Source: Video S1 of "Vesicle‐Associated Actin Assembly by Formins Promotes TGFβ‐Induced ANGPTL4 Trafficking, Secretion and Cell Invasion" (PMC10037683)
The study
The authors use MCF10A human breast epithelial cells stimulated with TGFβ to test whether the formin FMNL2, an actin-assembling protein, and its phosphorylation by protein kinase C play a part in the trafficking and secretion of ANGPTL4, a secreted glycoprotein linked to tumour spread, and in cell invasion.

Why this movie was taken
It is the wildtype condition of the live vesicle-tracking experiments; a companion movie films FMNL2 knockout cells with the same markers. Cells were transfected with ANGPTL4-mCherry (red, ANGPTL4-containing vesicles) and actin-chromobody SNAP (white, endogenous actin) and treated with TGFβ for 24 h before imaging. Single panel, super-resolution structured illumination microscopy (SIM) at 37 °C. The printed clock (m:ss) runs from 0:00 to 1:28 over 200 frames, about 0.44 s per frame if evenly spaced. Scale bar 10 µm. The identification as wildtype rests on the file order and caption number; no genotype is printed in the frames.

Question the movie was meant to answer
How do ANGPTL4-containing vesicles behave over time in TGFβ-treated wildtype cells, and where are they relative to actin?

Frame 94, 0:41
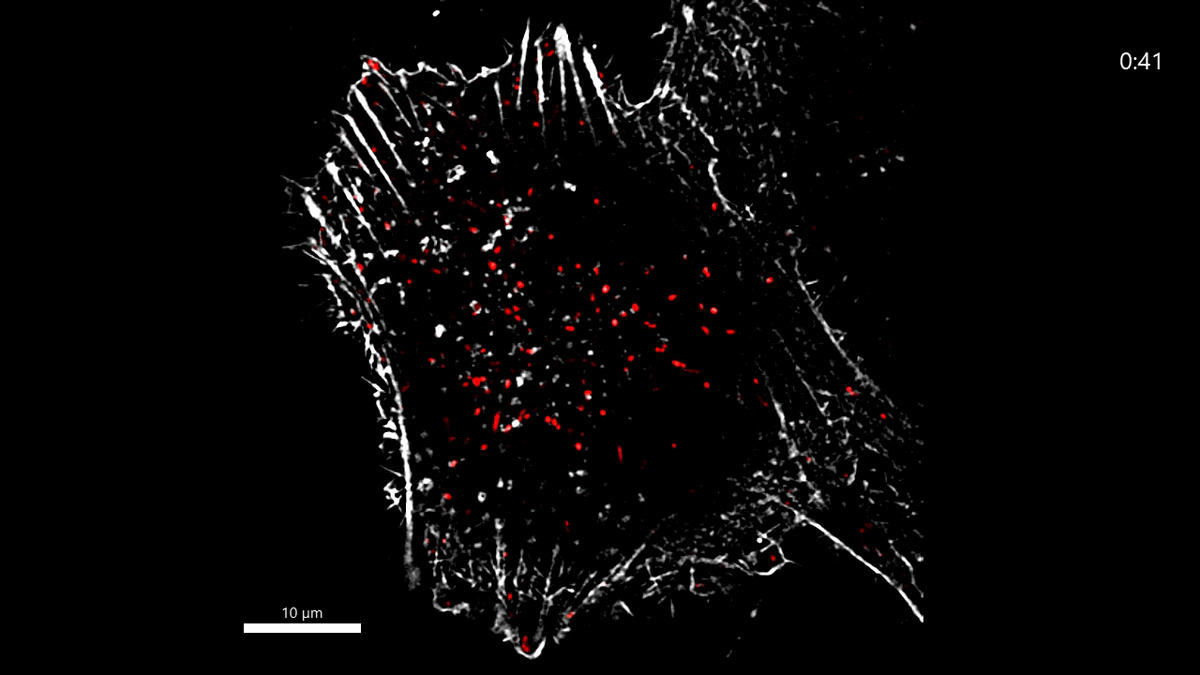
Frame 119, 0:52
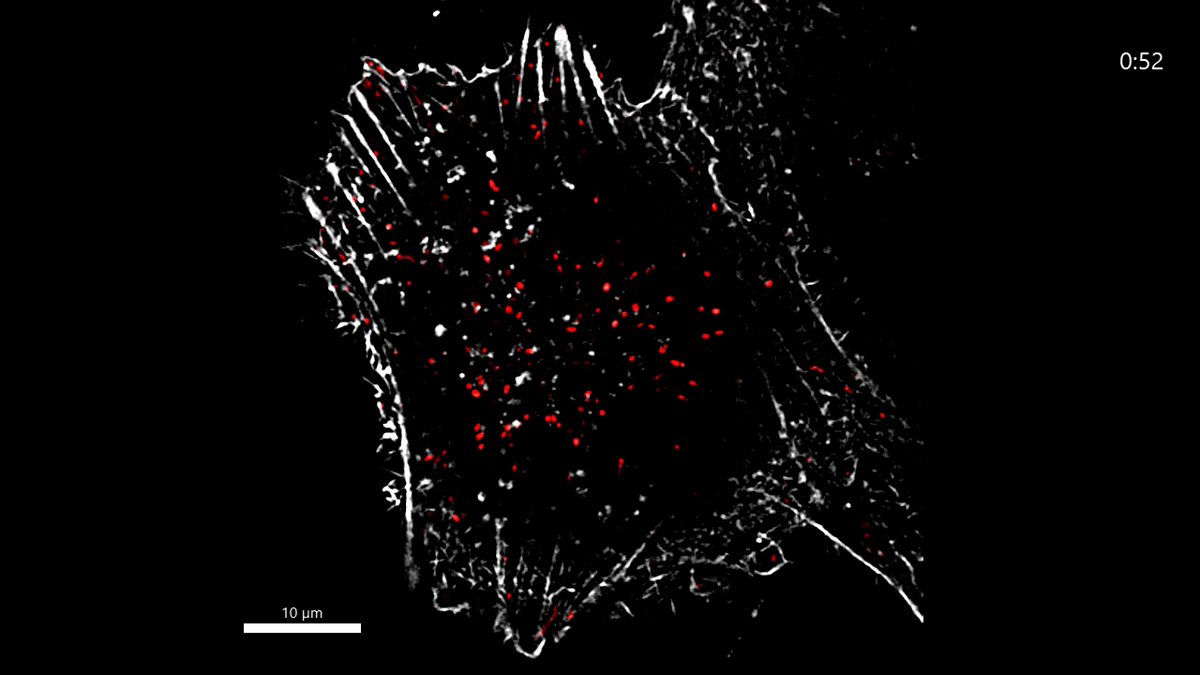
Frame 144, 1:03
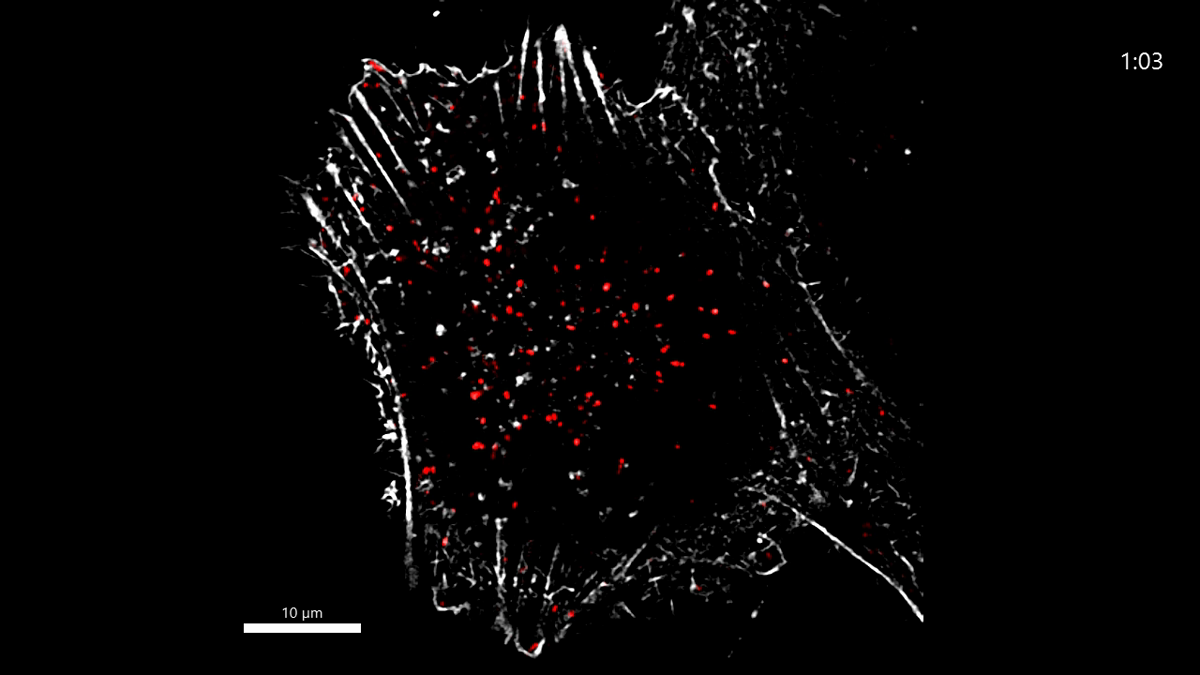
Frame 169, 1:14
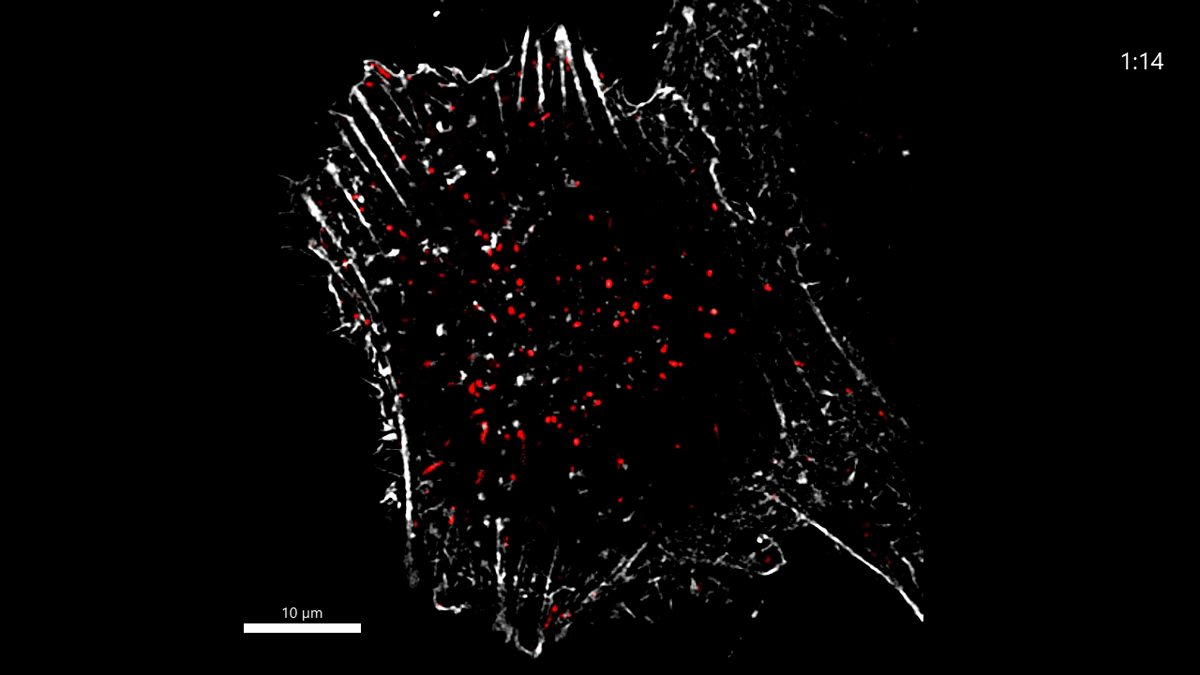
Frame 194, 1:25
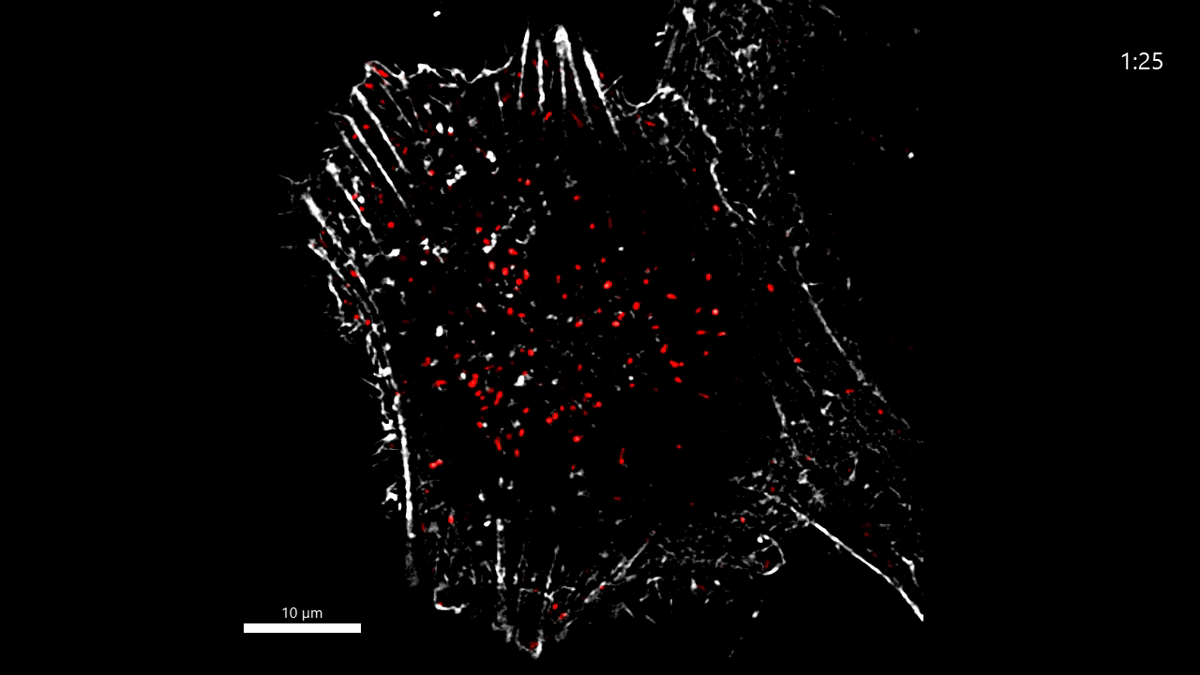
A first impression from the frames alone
Faint, beaded ANGPTL4 streaks are too long to be simple motion blur at the carrier speeds measured here. Seen: faint streaks about 2 to 3 µm long appear in single frames, and several (frames 169, 177, 188) look like rows of dots. Arithmetic: if a frame collects light for at most about 0.44 s, a 3 µm streak made by one moving carrier needs about 7 µm/s. The fastest tracked run was about 1.6 µm/s, which would blur by only about 0.7 µm. The notes read these streaks as fast runs, and that does not fit. Inference: they may be short-lived thin tubules, possibly pearled, that extend and retract or break up; or a small fast class of carriers; or several small vesicles queued on one track. The dots could also be one carrier sampled by successive SIM raw exposures, so tubule and motion must be separated before any speed is quoted.

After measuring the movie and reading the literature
Beaded streaks are moving vesicles smeared by SIM
The thin dotted ANGPTL4 streaks are really in the images, but most are best read as single vesicles running at an ordinary 2 µm/s, each smeared over about 1.4 s because every movie frame is built from a sliding window of raw exposures, so tubules or very fast carriers are not needed.

ANGPTL4 carriers in this wildtype cell sometimes appear as thin dotted lines 2-3 µm long. The first reader judged them too long for motion blur and proposed tubules, fast carriers or queues. The raw SIM exposures that would settle it directly are not published. What the movie itself shows points firmly to blur.

Stepped frame by frame, a streak is not an isolated event. At frames 77-83 a compact spot sends out a line, the line lets go of its start, and a compact spot remains at the far end; frames 174-181 and 185-192 are alike. In three clean streaks each place is lit for 3.1-3.2 frames on average while front and tail travel together at 2-2.8 µm/s; two others, which run into neighbouring spots, fit less well. The dots stay put, switching on and off in order, as expected of one carrier caught in successive raw exposures.

Counted automatically, 35 of 44 thin objects longer than 2 µm glide, with head and tail moving the same way. Of these, 28 of 35 dwell 3-4 frames, seven longer, none shorter. Eight of 44 persist and are not explained here. One was classed as extending and retracting, but by eye it is a short spot beside an actin cable.

The window shows up without streaks too. Frame-to-frame changes in the actin channel are anticorrelated at lag three, less at four, then not at all: a moving sum about 3.25 frames long. In the knockout movie the lag is four, and 12 of 14 gliding streaks there dwell 4-5 frames. A tubule has no reason to follow the memory of the actin channel. The red channel alone decays slowly and is less clear.

The effective exposure is thus about 1.4 s rather than 0.44 s, and a 3 µm streak needs about 2 µm/s, near the 1.6 µm/s already tracked and within published speeds of secretory vesicles.

The source paper names the cause: Figures 4 and S2 were taken in 'burst mode, sliding processing' on an Elyra 7. It does not discuss streaks in the passages read. A methods paper names this very mode and finds no gain in temporal resolution.

Untested: one dot per exposure, the number of exposures per window (9 to 13), and the motor involved. A caution follows: short-lived elongated shapes in these two movies should not be read as carrier shape, and fast runs approach the tracker's 1 µm step limit. The finding is an imaging artefact of ordinary transport.

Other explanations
1) Short-lived thin or pearled tubules that extend and retract: about 3%. For: still-frame shape; 1 of 44 WT objects classed extend-retract, but viewed it is a short spot shifting beside an actin cable, not a tubule. Against: 35 of 44 have head and tail moving the same way, dwell tracks the window in two movies, dots do not drift. 
2) Very fast carriers, about 7 µm/s: <1%. Against: directly measured front edges 1.75-2.35 µm/s in 5 of 5; 7 µm/s assumed a 0.44 s exposure. 
3) Several vesicles queued on one track: 1-2%. Against: dots stationary, switched off in order of appearance; one compact spot before and after in the streaks followed. 
4) SIM ringing alone, with no moving object: <1%; it may add to dot contrast, not separated. 
5) Video compression or blending: unlikely; window length differs between movies and dots are discrete, but only mp4 files could be tested.

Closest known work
Nearest: PMC7901338 (opened by passages): assesses 'rolling SIM', names the BURST mode of the Zeiss Elyra 7, and finds no gain in temporal resolution, with fine detail prone to temporal artefacts. Same: same mode and cause. Differs: intensity-oscillation tests; the passages read do not show beaded streaks from moving vesicles. Left as new: only this illustration and the window length for these movies. 
PMC7710357 (opened by passages): Rab6 secretory vesicles run at 1.20 and 1.71 µm/s, dynein-driven runs cited at 2-4 µm/s. Same: speed range. Differs: other cells and marker, no SIM blur. 
PMC10996651 (opened by passages): real tubular Golgi carriers by Lattice SIM in HeLa; keeps the tubule rival biologically possible. 
PMC11133488 (opened by passages): describes rolling reconstruction as a speed method. 
PMC11621023 (abstract only): motion artefacts in multi-shot imaging including SIM.

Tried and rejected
First kymographs missed some streaks because paths were misplaced; redrawn. Integrated red intensity around the f79 streak, meant to test conservation, rose from 22k to 34k and fell back: it came out uninformative because other spots entered the box. A first elongated-object count (173 WT, 158 KO events) mixed in touching spots and was replaced by the stricter one in a check, which still should not be used as a WT/KO comparison of transport, as most KO objects are persistent. Clock-change detection failed, so 88 s/199 intervals was used. A fixed number of raw exposures (9 or 13) could not be settled.

